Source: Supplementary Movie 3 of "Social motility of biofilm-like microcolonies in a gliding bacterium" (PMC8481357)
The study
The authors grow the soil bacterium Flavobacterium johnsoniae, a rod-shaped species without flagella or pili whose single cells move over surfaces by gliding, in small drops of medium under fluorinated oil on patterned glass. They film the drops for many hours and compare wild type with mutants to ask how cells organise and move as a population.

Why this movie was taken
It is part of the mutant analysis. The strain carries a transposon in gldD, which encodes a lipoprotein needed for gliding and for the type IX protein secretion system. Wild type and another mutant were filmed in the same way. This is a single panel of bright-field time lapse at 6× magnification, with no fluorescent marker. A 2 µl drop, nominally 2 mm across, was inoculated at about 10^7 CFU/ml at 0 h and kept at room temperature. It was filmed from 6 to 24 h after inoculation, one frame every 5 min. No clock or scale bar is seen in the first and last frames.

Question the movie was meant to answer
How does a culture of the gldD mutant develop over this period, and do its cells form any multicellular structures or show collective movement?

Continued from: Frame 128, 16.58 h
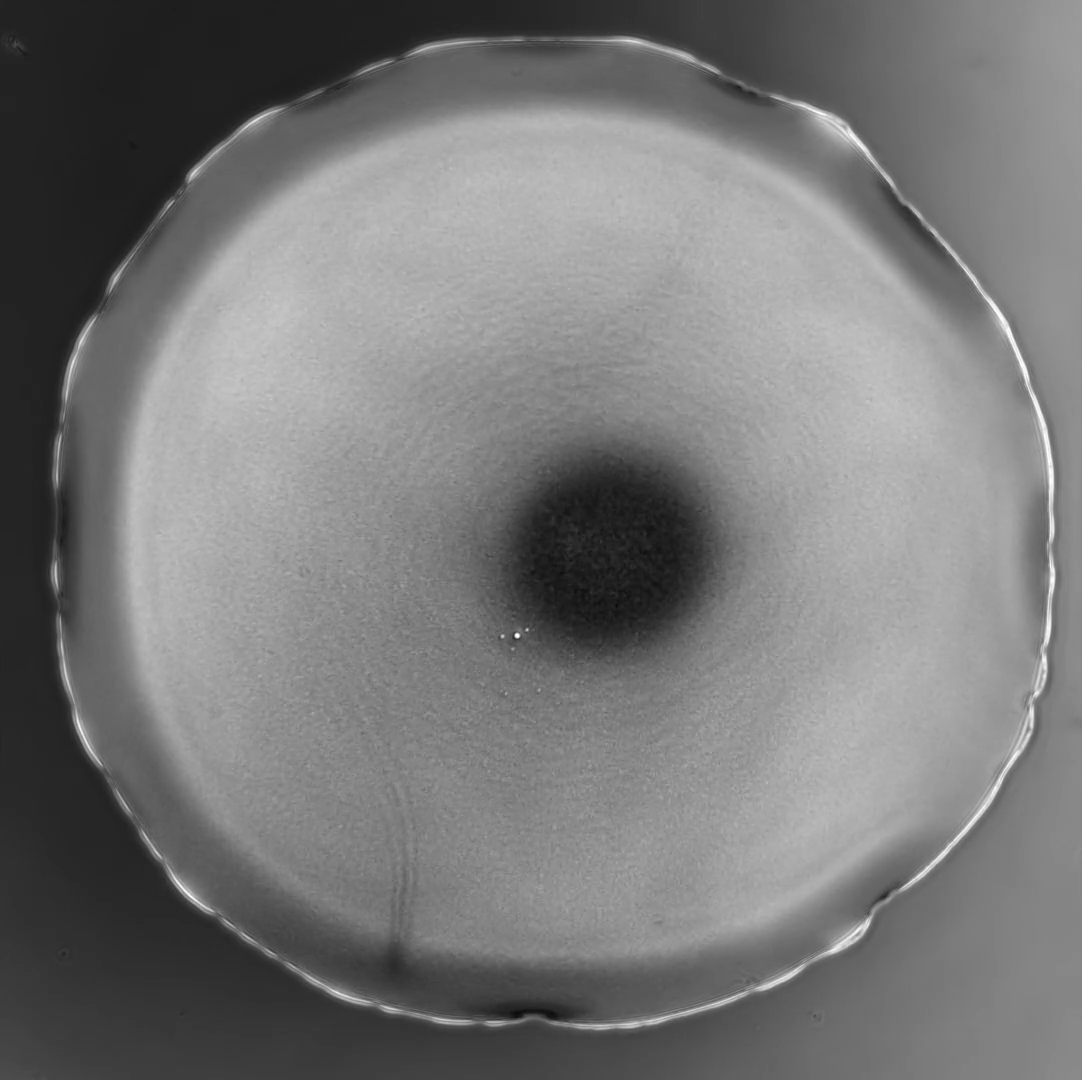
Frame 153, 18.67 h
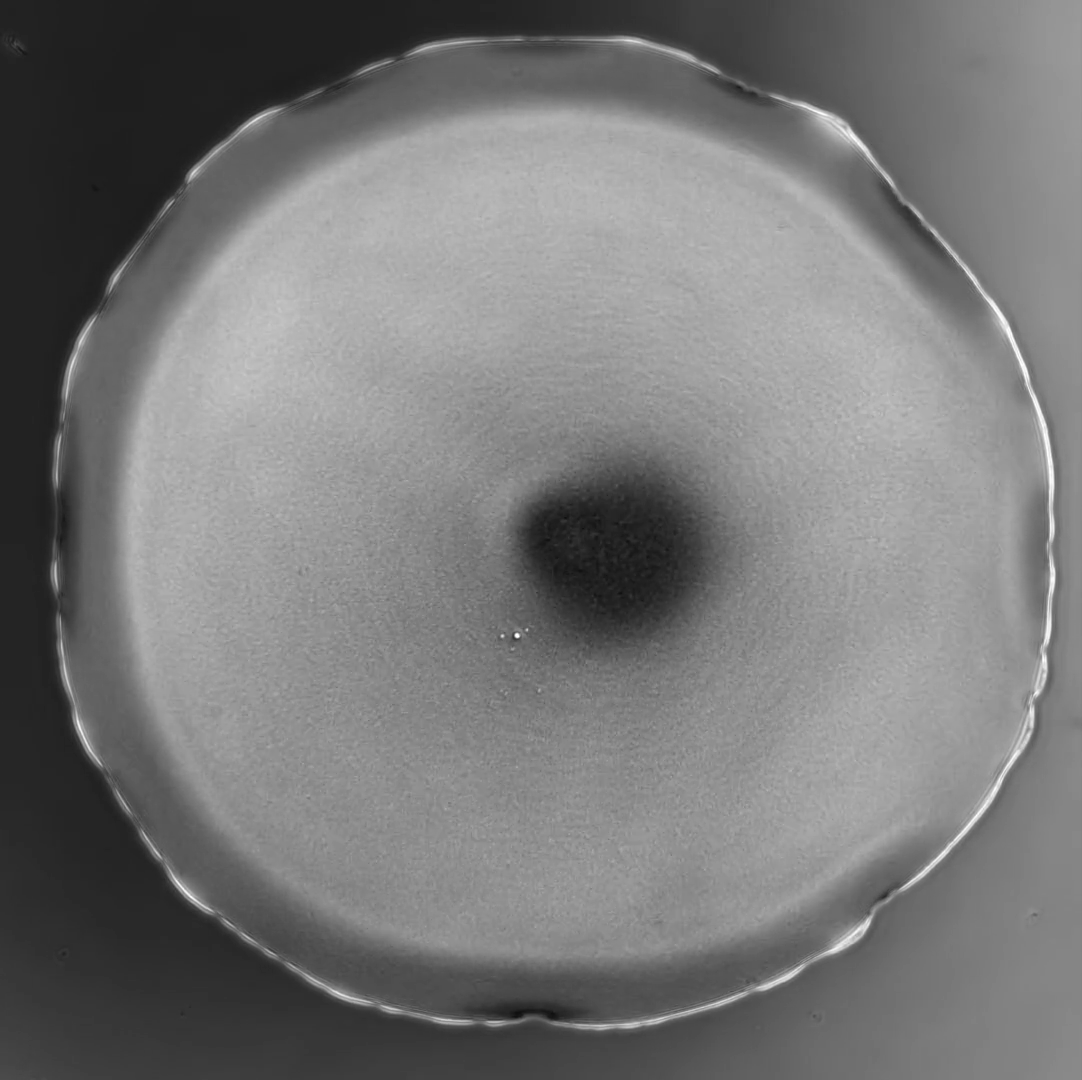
The dense pool of mutant cells begins to empty into the rest of the drop, and the streak on its midline goes with it. Both hold until about 18.4 h. The streak is fading by 18.5 h and gone by 18.58 h, while the pool falls from about 27% light loss to 21-22% by 18.67 h and a neighbouring region beyond it gains about 2%. The average over the whole drop stays near 14%, so the cells are being moved, not lost. Brownian motion would carry a rod only ten or twenty micrometres in this time, and cells without GldD should not glide, so the circulation that held the pool has probably shifted or stopped.

This is a useful test of cohesion: cells packed together for some twelve hours come apart within minutes and leave no clumps, so they were crowded but not firmly bound.

From about 17.25 h the round dark centre grows a blunt shoulder on one side, bordered by a faint bright crescent by 18.67 h. Because this shadow probably reflects the drop's curvature, a local change in the interface is likeliest, and no coarse texture or sharp boundary marks an aggregate there. No group travels on its own.

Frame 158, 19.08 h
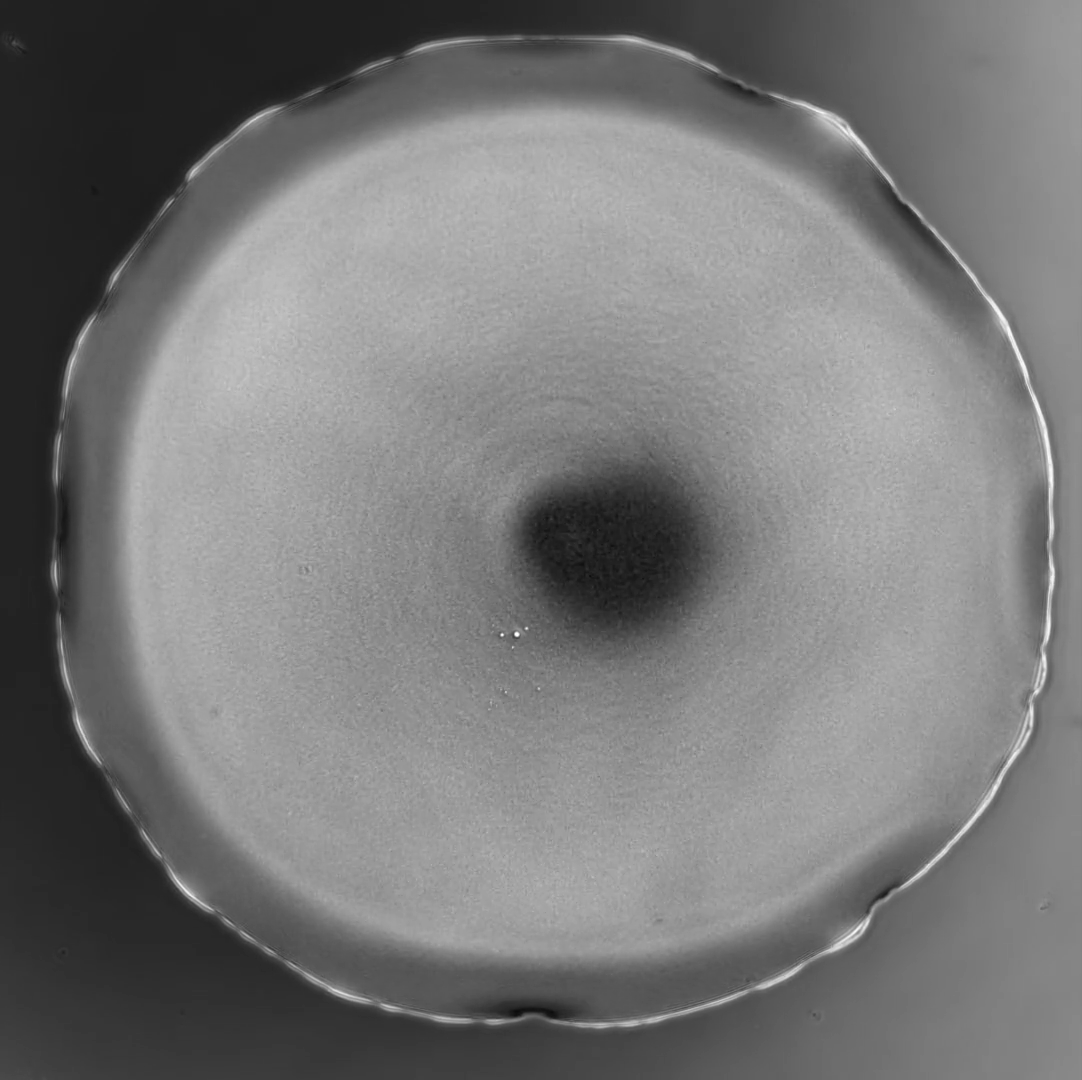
The mutant cells finish spreading out of their pool, leaving the drop nearly even. Over these 25 minutes the former pool's light loss falls from about 21-22% to 14%, close to the 10-12% elsewhere. Mixing is fastest until about 18.85 h and then slows. Cells are swept across half a millimetre or more in this time, which needs bulk flow and not diffusion. The pool leaves no clumps, strands or fixed edge behind, so cells lacking GldD behave as a loose suspension even after long crowding.

The shoulder on the dark centre persists with little growth, and by 19.08 h fine arcs just outside it are clearer, nested around that side. A locally bent interface is the likeliest cause, perhaps with cells held there in a thin layer; uneven curvature of the drop stretching the image of dispersed cells would look similar, and the change is faint. The streak from the margin has not returned, and no travelling groups appear.

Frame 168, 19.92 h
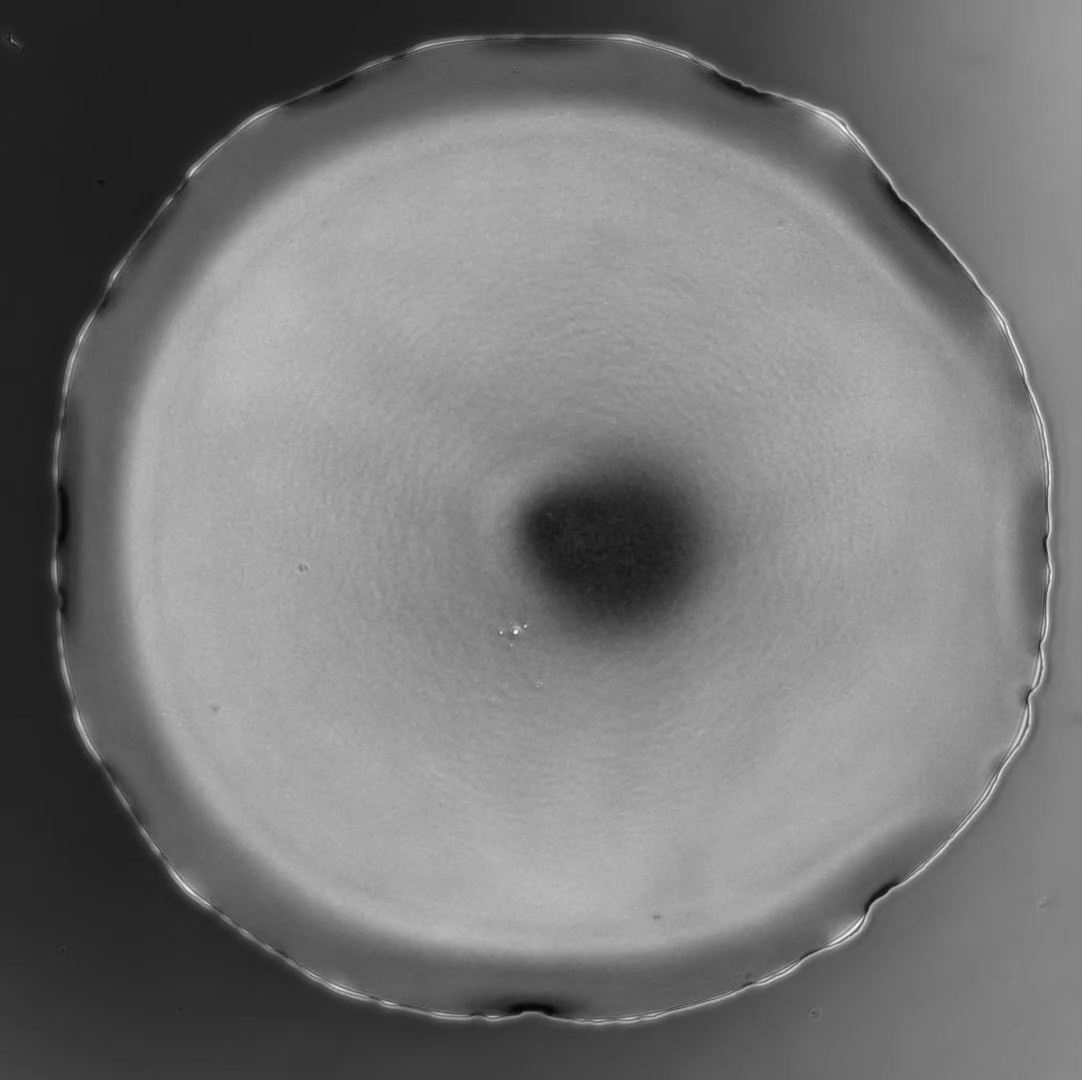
The mutant culture stays mixed and unstructured, and the side that once held the dense pool becomes the clearer one. Its light loss falls from about 14% to 9%, while part of the opposite side reaches 13%, with the contrast reversing at about 19.4 h. Passive cells being carried round to the other side would do this, although a gradual shift in lighting or focus may exaggerate it. The whole-drop average also falls, from about 12% to 11%, which redistribution alone cannot explain.

From about 19.5 h the fine grain gives way to slightly coarser, short ripples that curve around most of the centre, and the arcs beside the shoulder no longer stand out. Denser cells over more of the oil interface could produce these, but the drop's margin softens and the beads dim at the same time, and the wild-type and fjoh_0352 drops lose sharpness over the same hours. Drifting focus therefore probably accounts for much of the coarser texture. The ripples do not condense into clumps or form travelling groups, so cells lacking GldD still show no collective movement or active assembly at nearly 20 h.

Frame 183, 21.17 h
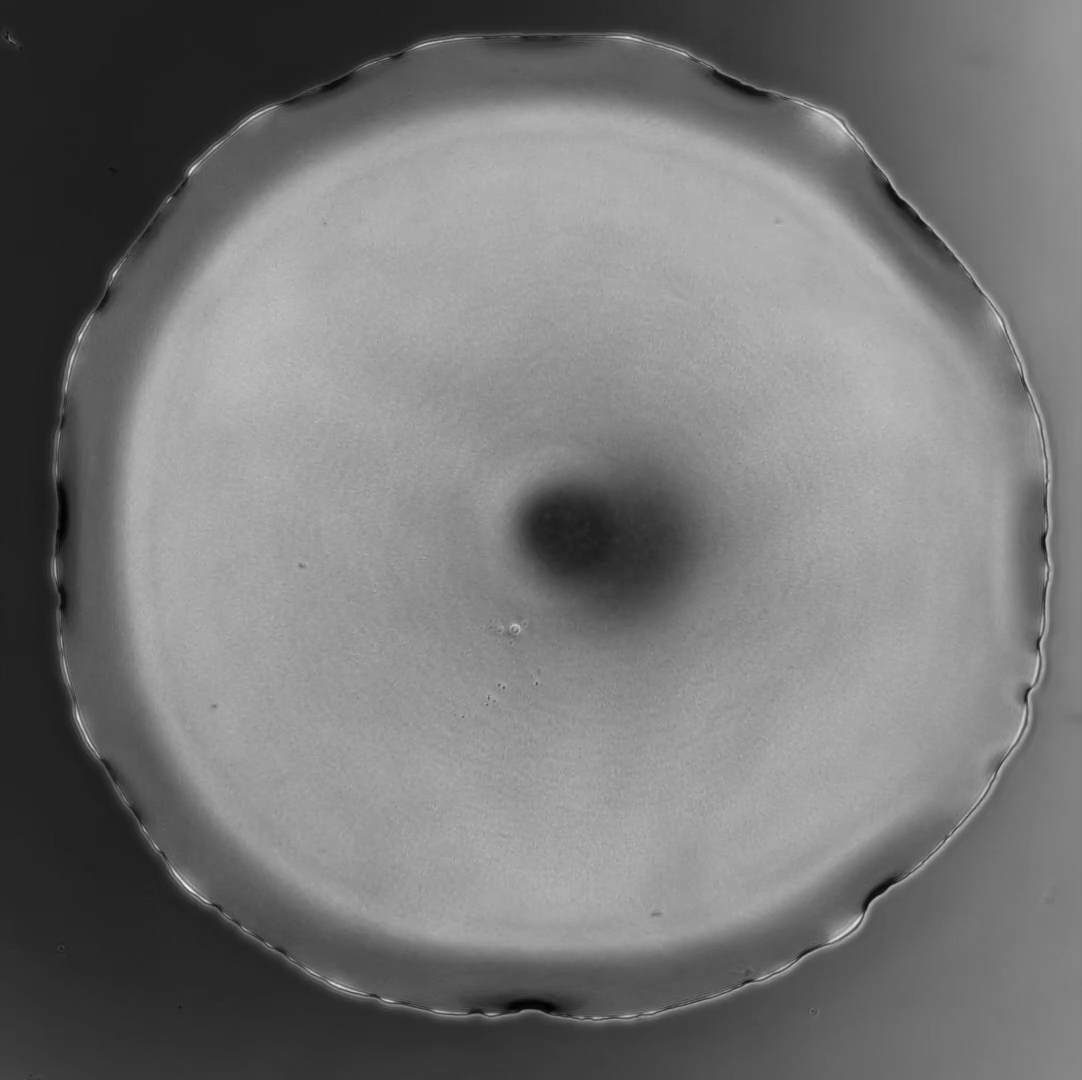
The mutant cells start gathering again on the side where the first pool stood, which suggests that the same circulation has returned. That side keeps clearing to about 7% light loss at 20.4 h, then from 20.6 h darkens to about 15% by 21.17 h, while part of the opposite side pales from 13-14% to 10%. Doubling the light loss in about half an hour is too fast for division, and the reciprocal change fits passive cells carried back across the drop. No streak or sharp edge marks this new pool yet.

The coarse ripples around the centre persist to about 20.3 h, then return to fine grain by 20.75 h without leaving clumps or strands. The central beads now look ring-like, with a few extra specks beside them, so focus is probably still drifting; tiny new clumps are possible but unproven.

The dark centre also changes: from about 20.5 h the part over its original position gradually pales, leaving the former shoulder as a darker, rounded core with a fainter lobe beside it. A change in the interface's curvature is the likeliest cause, and its soft edge and lack of coarse texture give no sign of an aggregate. No group of cells is seen travelling.

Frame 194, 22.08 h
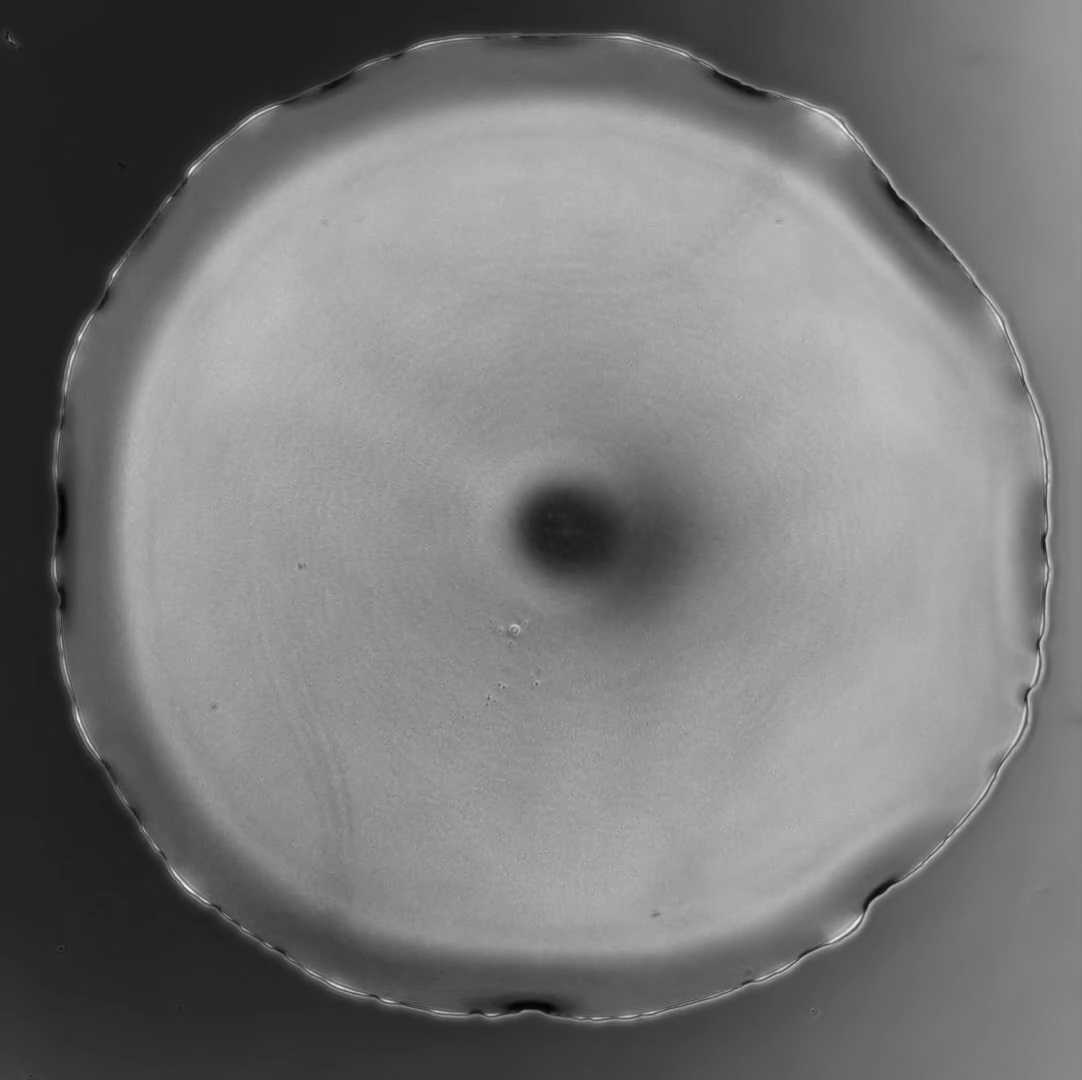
The mutant cells are suddenly concentrated again on the original side, and a line pattern returns with them. Until 22.00 h the re-formed pool is stable at 15-16% light loss and has no streak. By 22.08 h it has jumped to about 21%, its flanks have cleared slightly, several fine, evenly spaced strands curve inward from the rim, and a fainter streak appears near the opposite margin. Division cannot do this in five minutes, and cells without GldD should not glide, so a burst of converging flow is the likeliest cause: pool and paired lines appear together, as they did when the first pool tightened. The nested spacing also resembles wrinkles in a thin cell layer compressed at the oil interface; whether the strands hold or drift should help separate the two.

The wild-type drop also shifts its shading at about this time, which points to a shared physical cause such as a change in temperature, not to behaviour of the mutant.

At the centre, the dark core gradually becomes rounder as its side lobe pales, probably through the changing curvature of the interface. No clumps or travelling groups appear.

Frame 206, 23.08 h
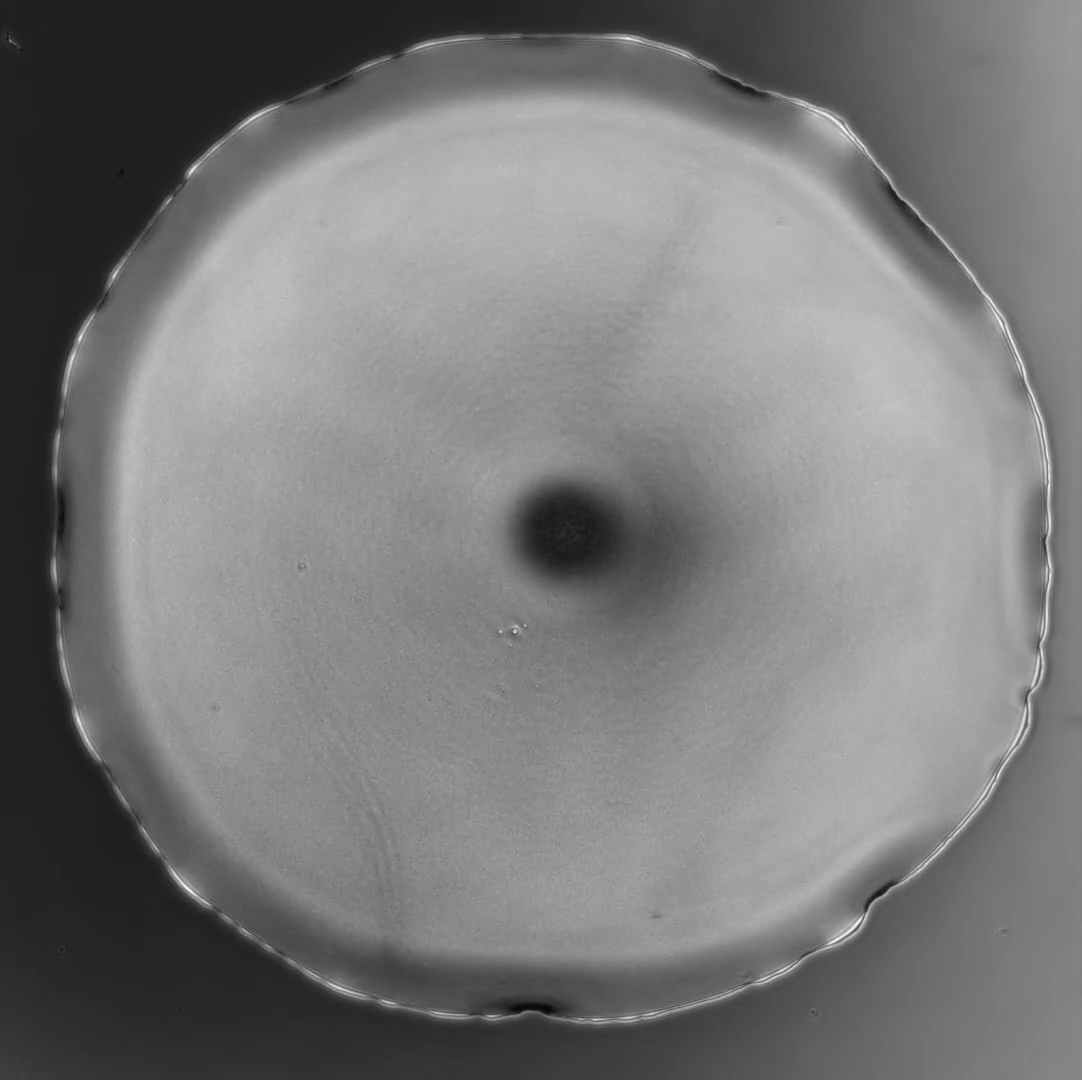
The mutant cells are most likely being carried by a recurring slow circulation, not assembling themselves. The pool tightens to about 27% light loss by 22.3 h as the strands near the margin strengthen. Both the strands and the fainter streak on the opposite side swing around the centre in the same sense, some 20-30° by 22.42 h. The lines fade and the pool loosens to about 22% by 22.6-22.7 h, then by 22.9 h the lines re-form near their earlier positions, the pool tightens again slightly, and the lines start shifting the same way. The second burst follows the first by about 45 minutes.

The strands therefore drift, which favours bands of cells gathered by opposing currents over anchored wrinkles. A weak cell film at the oil interface that folds and relaxes as it is pushed around remains possible. The wild-type drop also changes its shading abruptly near 22.2 and 22.6 h, so a shared physical drive, perhaps small temperature changes acting on surface tension, is more likely than local behaviour of cells.

The bands leave no clumps when they fade, and the grain stays fine, so cells lacking GldD still show no lasting aggregation or self-driven groups. The dark core keeps rounding only slightly.

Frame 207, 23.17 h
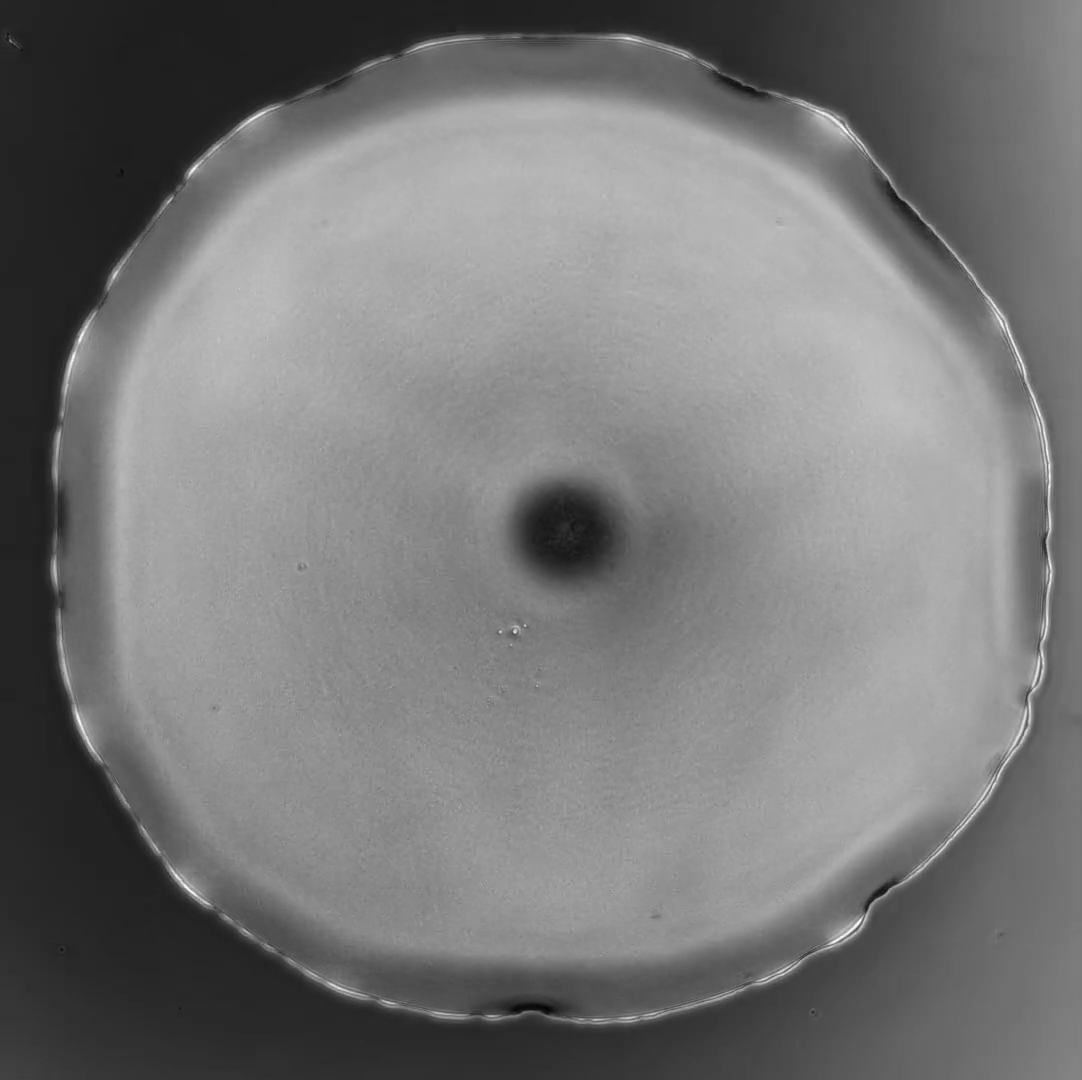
The line pattern in the mutant culture vanishes within five minutes, probably because the converging flow has stopped, though the lighting changes in the same frame. The nested strands by the margin and the streak on the opposite side disappear together, and the pool's light loss falls from about 23% to 20%. The rim shading also becomes more even and the lobe beside the dark core pales, but the background outside the drop darkens on one side and brightens on the other at the same moment. The light therefore reached the drop from a different angle, so the altered rim and core should not be read as the interface relaxing.

Brownian motion would carry a rod only about ten micrometres or so in this time, too little to erase the broader streak. Mixing by flow, or shallow folds relaxing in a surface layer, could do it; the changed lighting may also hide faint lines, so this frame alone cannot settle how far the cells have dispersed.

No clumps are left where the strands were, and the grain stays fine, so cells lacking GldD still show no lasting structure or collective movement.

